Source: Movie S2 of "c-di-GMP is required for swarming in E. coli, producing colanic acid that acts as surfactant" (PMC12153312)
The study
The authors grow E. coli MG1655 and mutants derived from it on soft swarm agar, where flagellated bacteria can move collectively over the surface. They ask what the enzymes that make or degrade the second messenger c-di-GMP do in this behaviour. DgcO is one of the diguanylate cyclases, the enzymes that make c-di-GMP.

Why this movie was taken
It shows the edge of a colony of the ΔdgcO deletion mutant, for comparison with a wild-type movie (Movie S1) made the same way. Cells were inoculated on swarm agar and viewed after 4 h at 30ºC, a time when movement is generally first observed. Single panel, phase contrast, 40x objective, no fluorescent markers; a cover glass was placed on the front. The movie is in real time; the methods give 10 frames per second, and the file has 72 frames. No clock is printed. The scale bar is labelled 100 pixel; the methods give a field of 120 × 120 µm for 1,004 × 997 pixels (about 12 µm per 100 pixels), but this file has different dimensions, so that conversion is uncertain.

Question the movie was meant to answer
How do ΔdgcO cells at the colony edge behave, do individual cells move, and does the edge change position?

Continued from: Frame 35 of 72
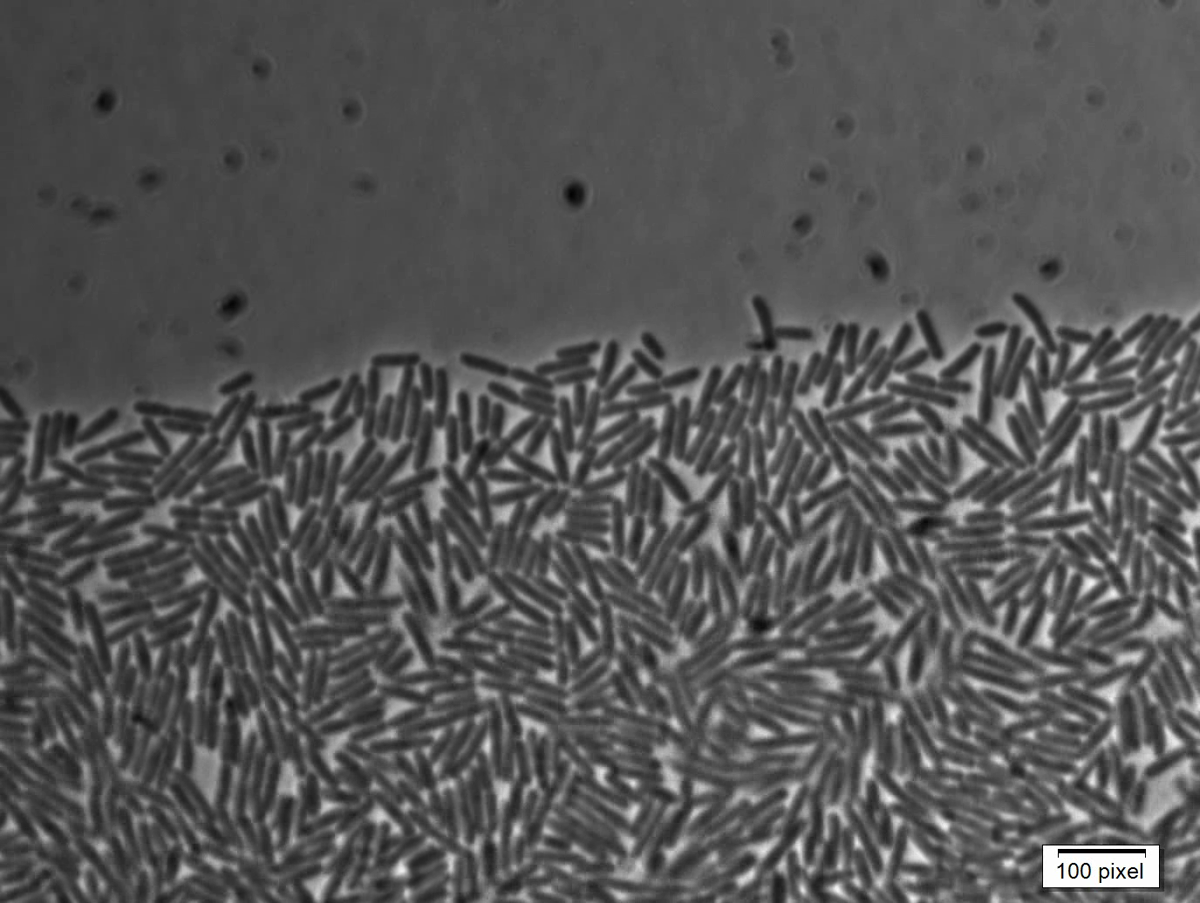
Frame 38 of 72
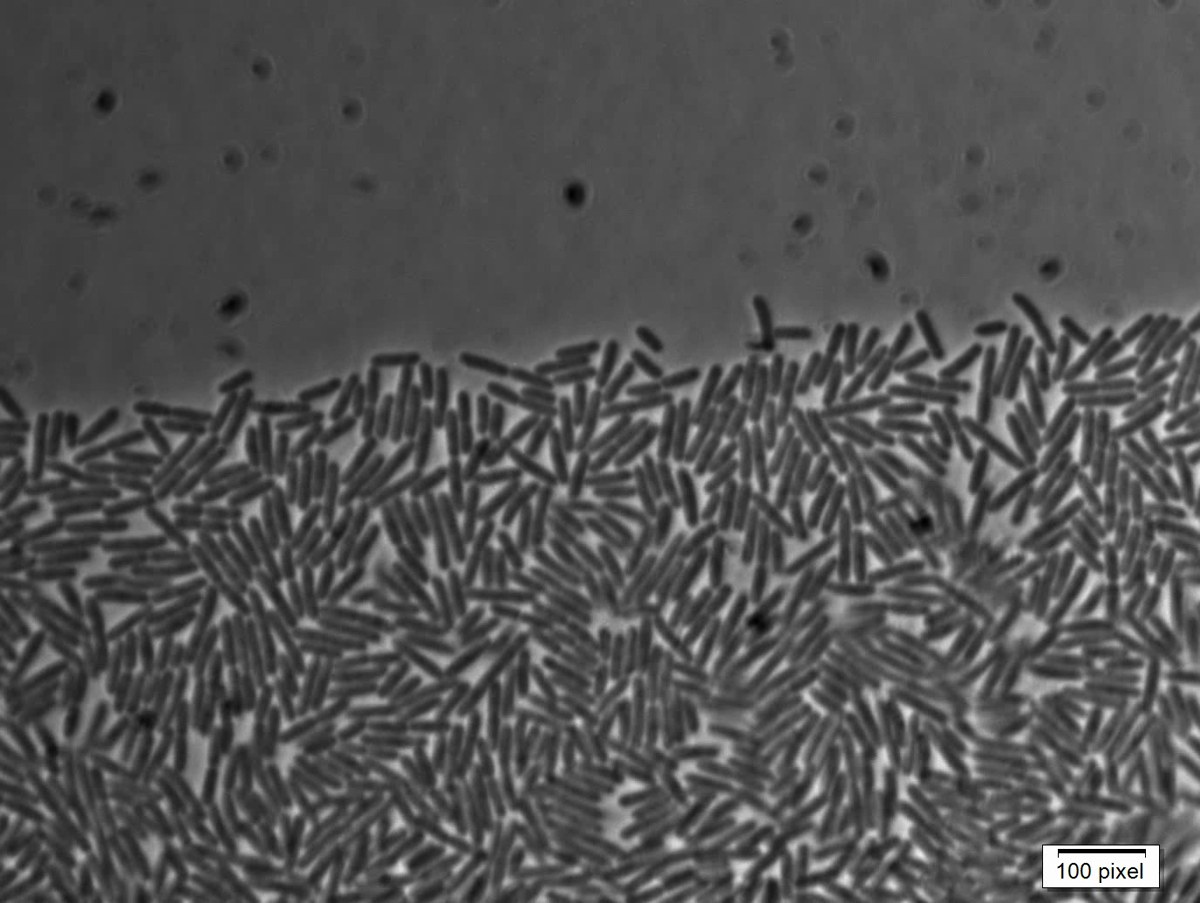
The ΔdgcO interior produces a brief burst of fast movement that spreads toward the rim but dies out before reaching it. The stack lying nearly parallel to the border holds for about 0.1 s, then scatters. As it does, the rods just behind it blur into a patch several cells wide while neighbours stay sharp, so these cells are probably moving fast during the exposure, though some may tilt or ride over others. A further 0.1 s later most of that patch has resolved into separate rods, and smearing appears at new places around it, including closer to the edge, where a fluid gap widens. Probably, one group's thrust and the fluid it drags set neighbours moving in turn.

The effect is uneven: beside the burst, rods gather into an upright column that persists, so mobility does not depend on depth alone.

At the rim, one cell swings from nearly edge-parallel to a slant and another shifts slightly outward, but the front does not advance.

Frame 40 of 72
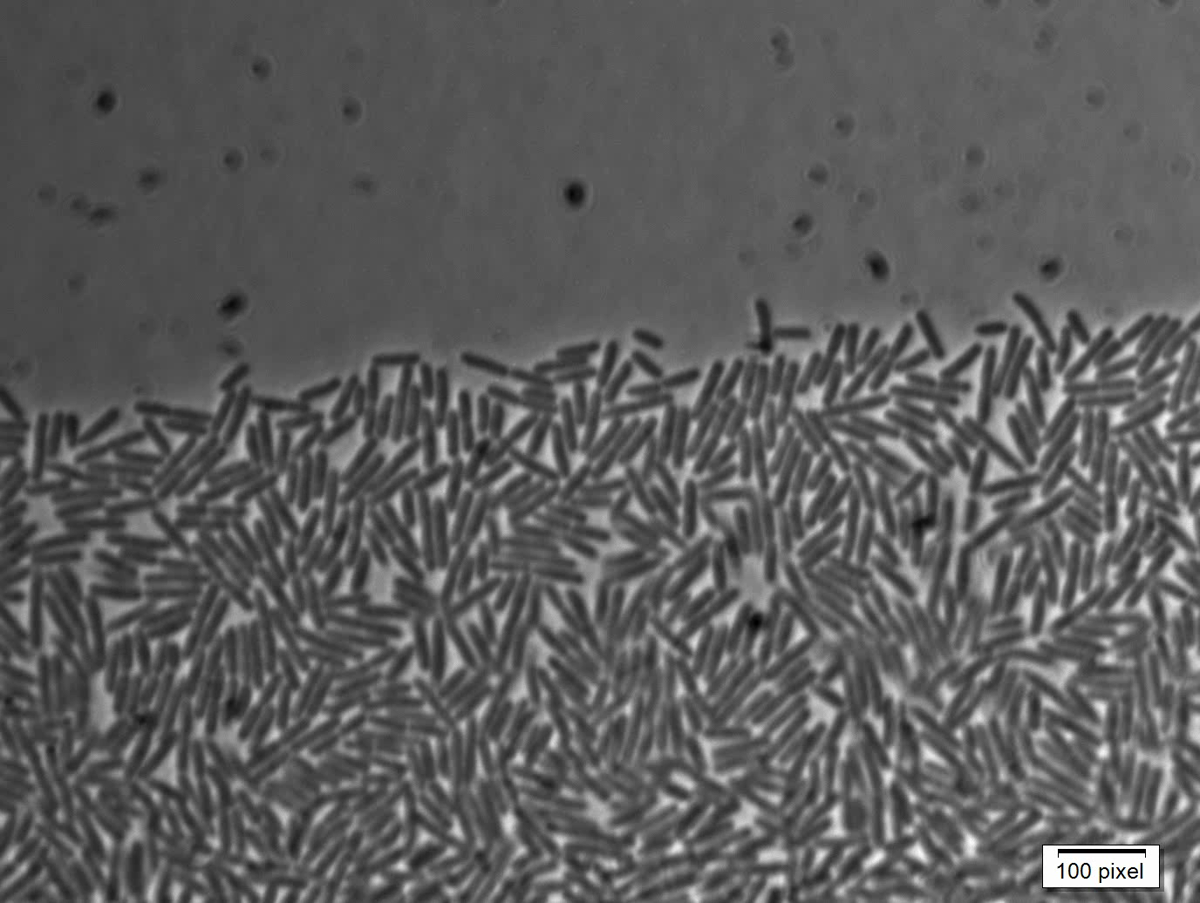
The ΔdgcO burst subsides within about 0.2 s, and its last smeared patch lies slightly deeper in the colony rather than nearer the rim. Over the first 0.1 s the patch shifts deeper and leaves a wider fluid gap on its edgeward side. Over the next 0.1 s it shrinks to a small remnant while upright rods enter the gap. The rods probably draw apart there and fluid and neighbours fill the space, so the burst probably trades cells locally without carrying them outward, though single cells cannot be followed through the smear.

Just behind it, slanted packets turn into a steeper, still slightly blurred stream. To the side, another gap opens among cells that had been closely packed. Crowding and thinning therefore remain coupled even as the fastest motion fades.

Nearer the edge, several stacks keep their arrangement. At the rim, a few cells tilt slightly in place, and the front does not measurably advance, which again suggests that the margin resists agitation only a few rows behind it.

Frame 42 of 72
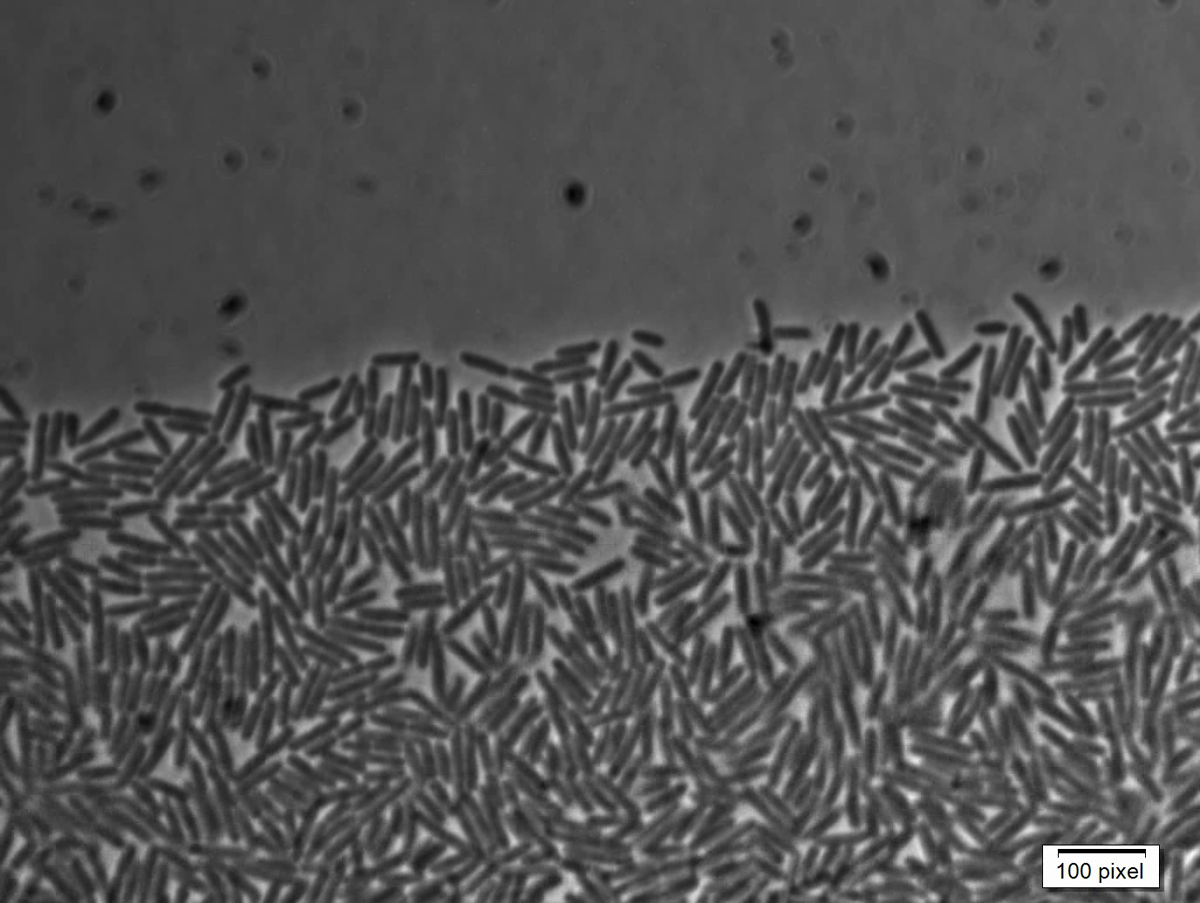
The ΔdgcO interior restarts fast movement near where the last burst faded, and this time it reaches closer to the rim. Within about 0.1 s, the upright rods there blur and break formation. Over the next 0.1 s they give way to a slanted stream, with a smeared patch at its edgeward end, only several rows behind the front. Packets probably turn into alignment and their thrust briefly adds up, although cells tilting or riding over one another could also smear the patch. Bursts thus recur rather than the colony settling down.

The gap left by the earlier burst largely fills as neighbours crowd in, some lying nearly parallel to the border, while another widens to the side between diverging packets. This again fits local exchange of cells and fluid.

Just edgeward of the smeared patch, side-by-side pairs keep their arrangement. At the rim, one cell swings from a slant to nearly upright with a slight outward shift, but its neighbours stay put and the front does not advance.

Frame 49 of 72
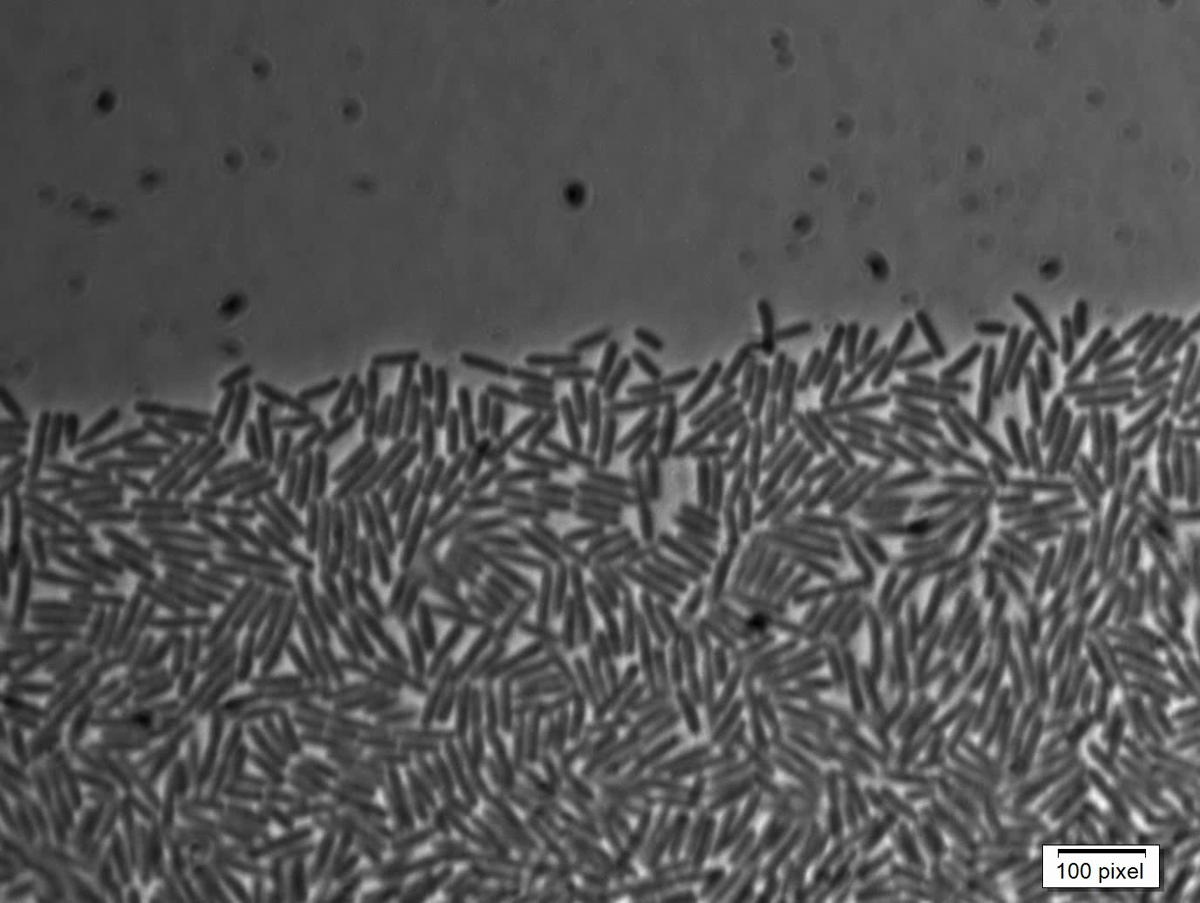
The ΔdgcO cells carry their rearrangement closer to the rim, yet most edge cells hold. Within about 0.3 s, a fluid gap opens only a few cell lengths behind the front as the older gap just deeper narrows. Upright rods flank the new gap, and it lasts about 0.4 s, longer than many deep gaps. Neighbours are probably slower to refill it where mobility falls off.

The fast patch is intermittent rather than steadily spreading. It resolves into separate rods within 0.1 s, smears again about 0.2 s later, and ends as a fan lying roughly parallel to the border. Deeper in, curved packets and a side-by-side row form, then give way within about 0.1–0.2 s to a broad band of steep rods. Collisions probably align these groups faster than thrust and shared flow can keep them together.

At the rim, one of a stacked pair tilts and slips slightly outward and a few cells pivot, while most stay in place. The front as a whole creeps outward by only a few percent of a cell length, so little of the nearby motility is converted into spreading.

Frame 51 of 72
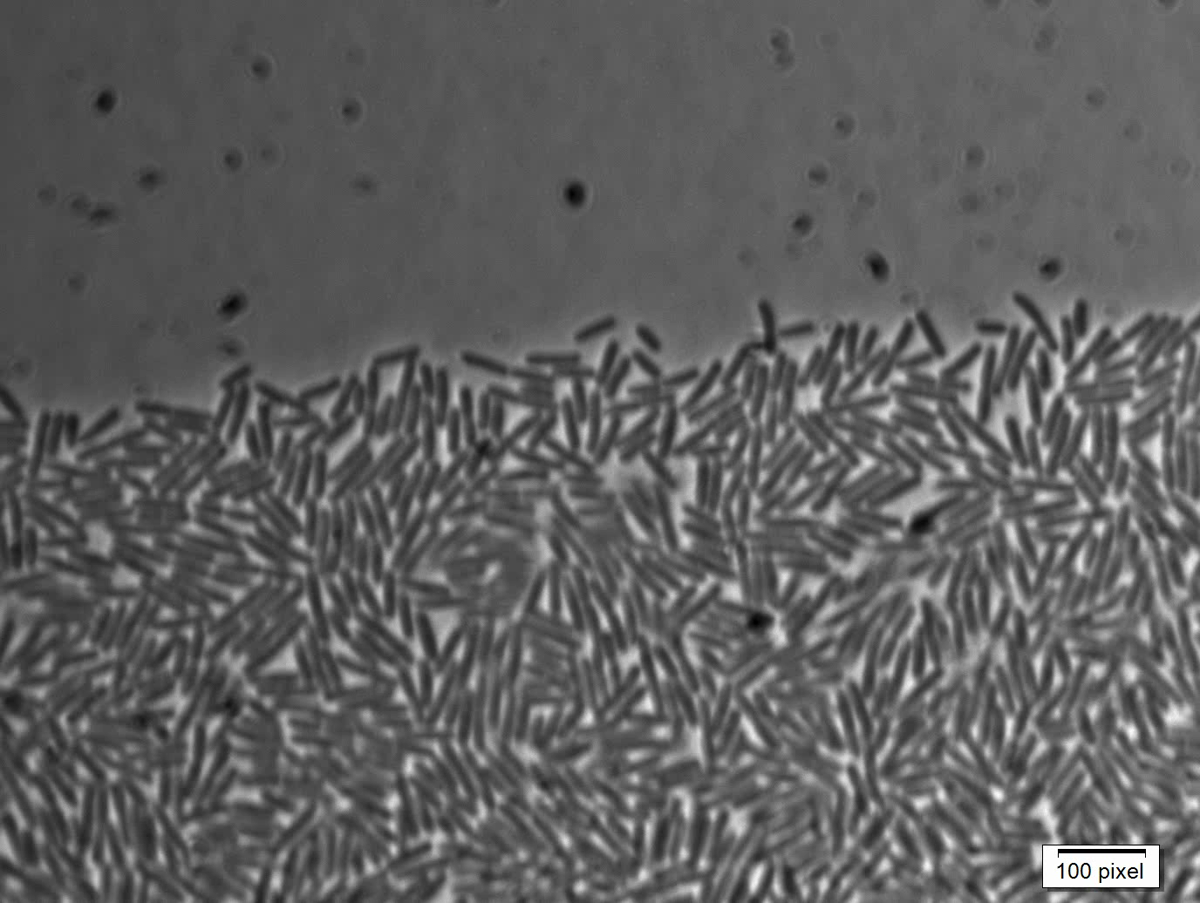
The ΔdgcO cells wind into a small swirl while refilling the gap that had lingered near the rim. Over about 0.2 s, an already curved group behind the front closes into a smeared ring around a small fluid pocket; the whole view loses some focus at the end, so only part of that smearing need be motion. Crowded rods that deflect one another can probably circulate this way when the slow margin blocks forward movement, but the frames are too far apart to tell which way they turn.

Beside it, the near-rim gap persists for the first 0.1 s, then narrows as slanted, partly blurred rods push in from its deeper side. Agitation thus reaches within a few cell lengths of the edge. Elsewhere, the fan loosens around a fluid pocket within 0.1 s, then a slanted packet crowds into it as a blurred stream appears just deeper.

At the rim, one edge cell slips slightly outward in the first 0.1 s and stops, and another tilts. The front as a whole does not measurably advance in this short interval.

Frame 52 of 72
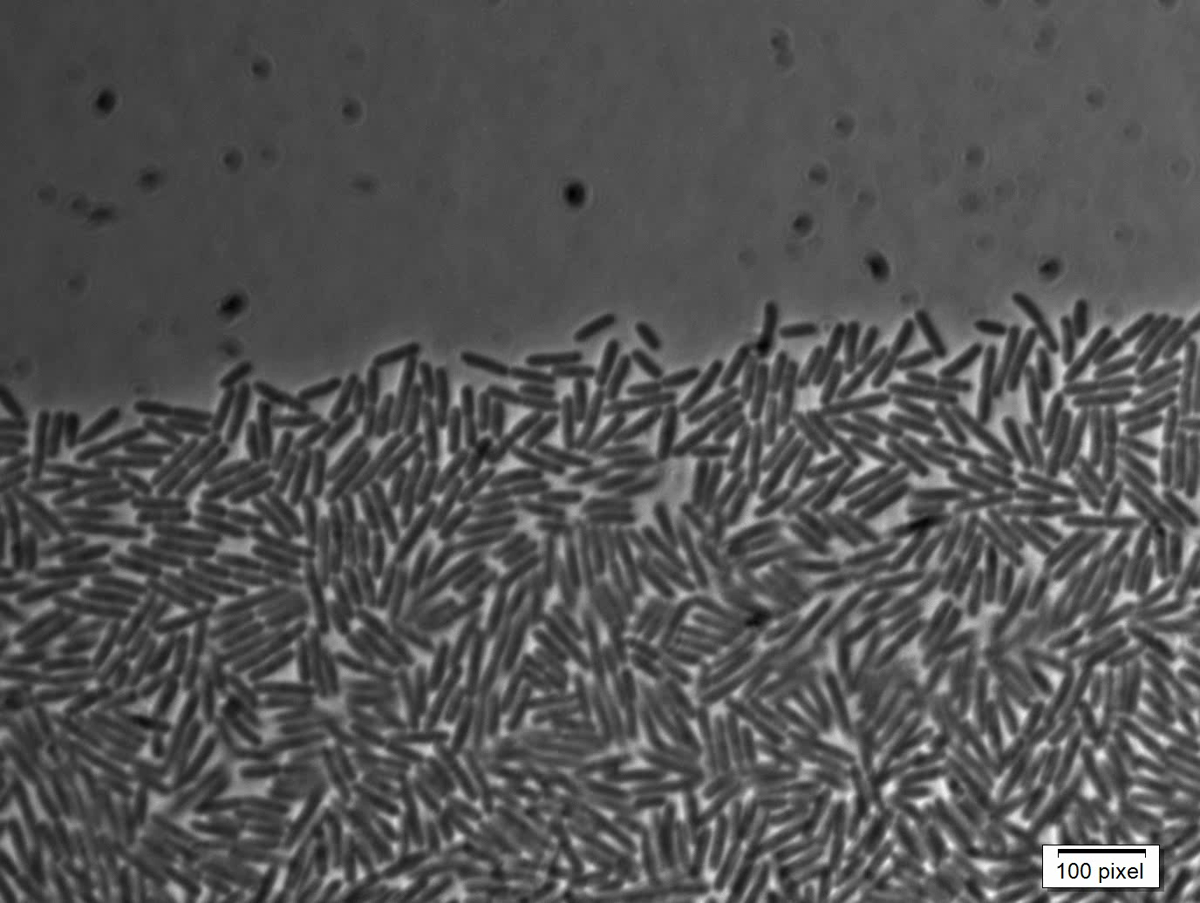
The ΔdgcO swirl lasts no longer than the other groups: one frame later its ring and central fluid pocket are gone, replaced by steep rods and a few slanted packets. This step is nominally 0.1 s, but the colony changes far more across it than across the two before it, so the real gap is probably longer. A circulating group is probably unstable here because neighbours keep colliding with it and no wall encloses it on every side.

The near-rim gap that had been refilling opens again, slightly to one side, as rods on its flank settle into a stack nearly parallel to the border. That refilling was therefore temporary, and cells and fluid are still trading places only a few rows behind the front. Deeper, the blurred stream resolves into a long slanted band, and a new smeared patch appears beyond it among diverging rods, so fast motion has probably moved on rather than stopped. The whole view is sharper, so a small focus shift may explain some of the lost blur.

At the rim, one cell straightens slightly, and the front does not measurably advance.

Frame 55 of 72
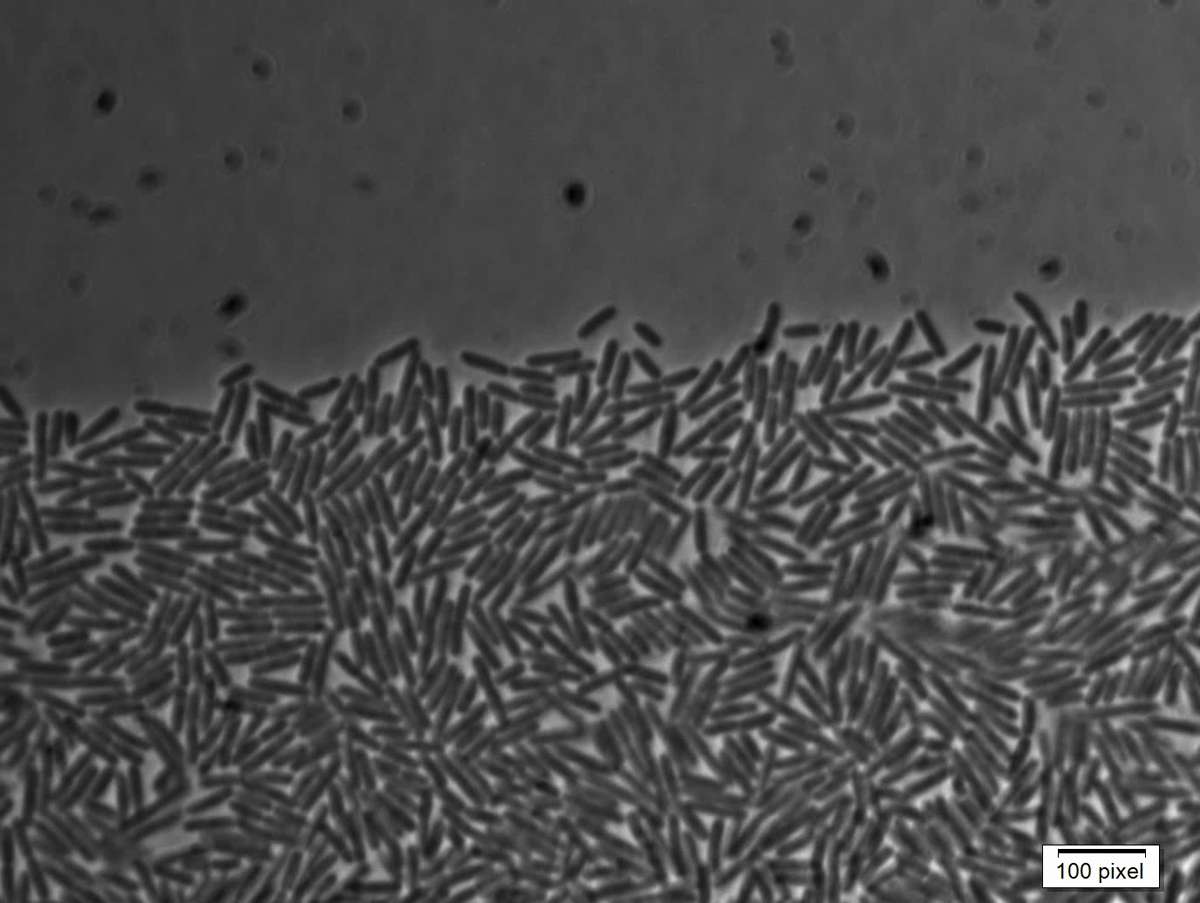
The ΔdgcO cells refill the near-rim gap again, and the space moves rather than vanishing. Rods blur as they push into it within about 0.1 s. By 0.3 s a steep packet occupies most of it, and a smaller fluid pocket lies to one side and slightly deeper. This supports local exchange of cells and fluid.

Deeper in, rods splay like spokes around another pocket, hold that pattern for about 0.2 s, then crowd into its centre. Packets converging from several sides probably jam briefly, until turning or fluid flow frees them. Beside it, a smeared stream appears by the end, roughly parallel to the border, so fast motion again arises at a new place.

Within a few rows of the rim, an upright side-by-side stack assembles and persists for at least 0.1 s. At the rim itself, a couple of cells tilt slightly, but the front does not advance.

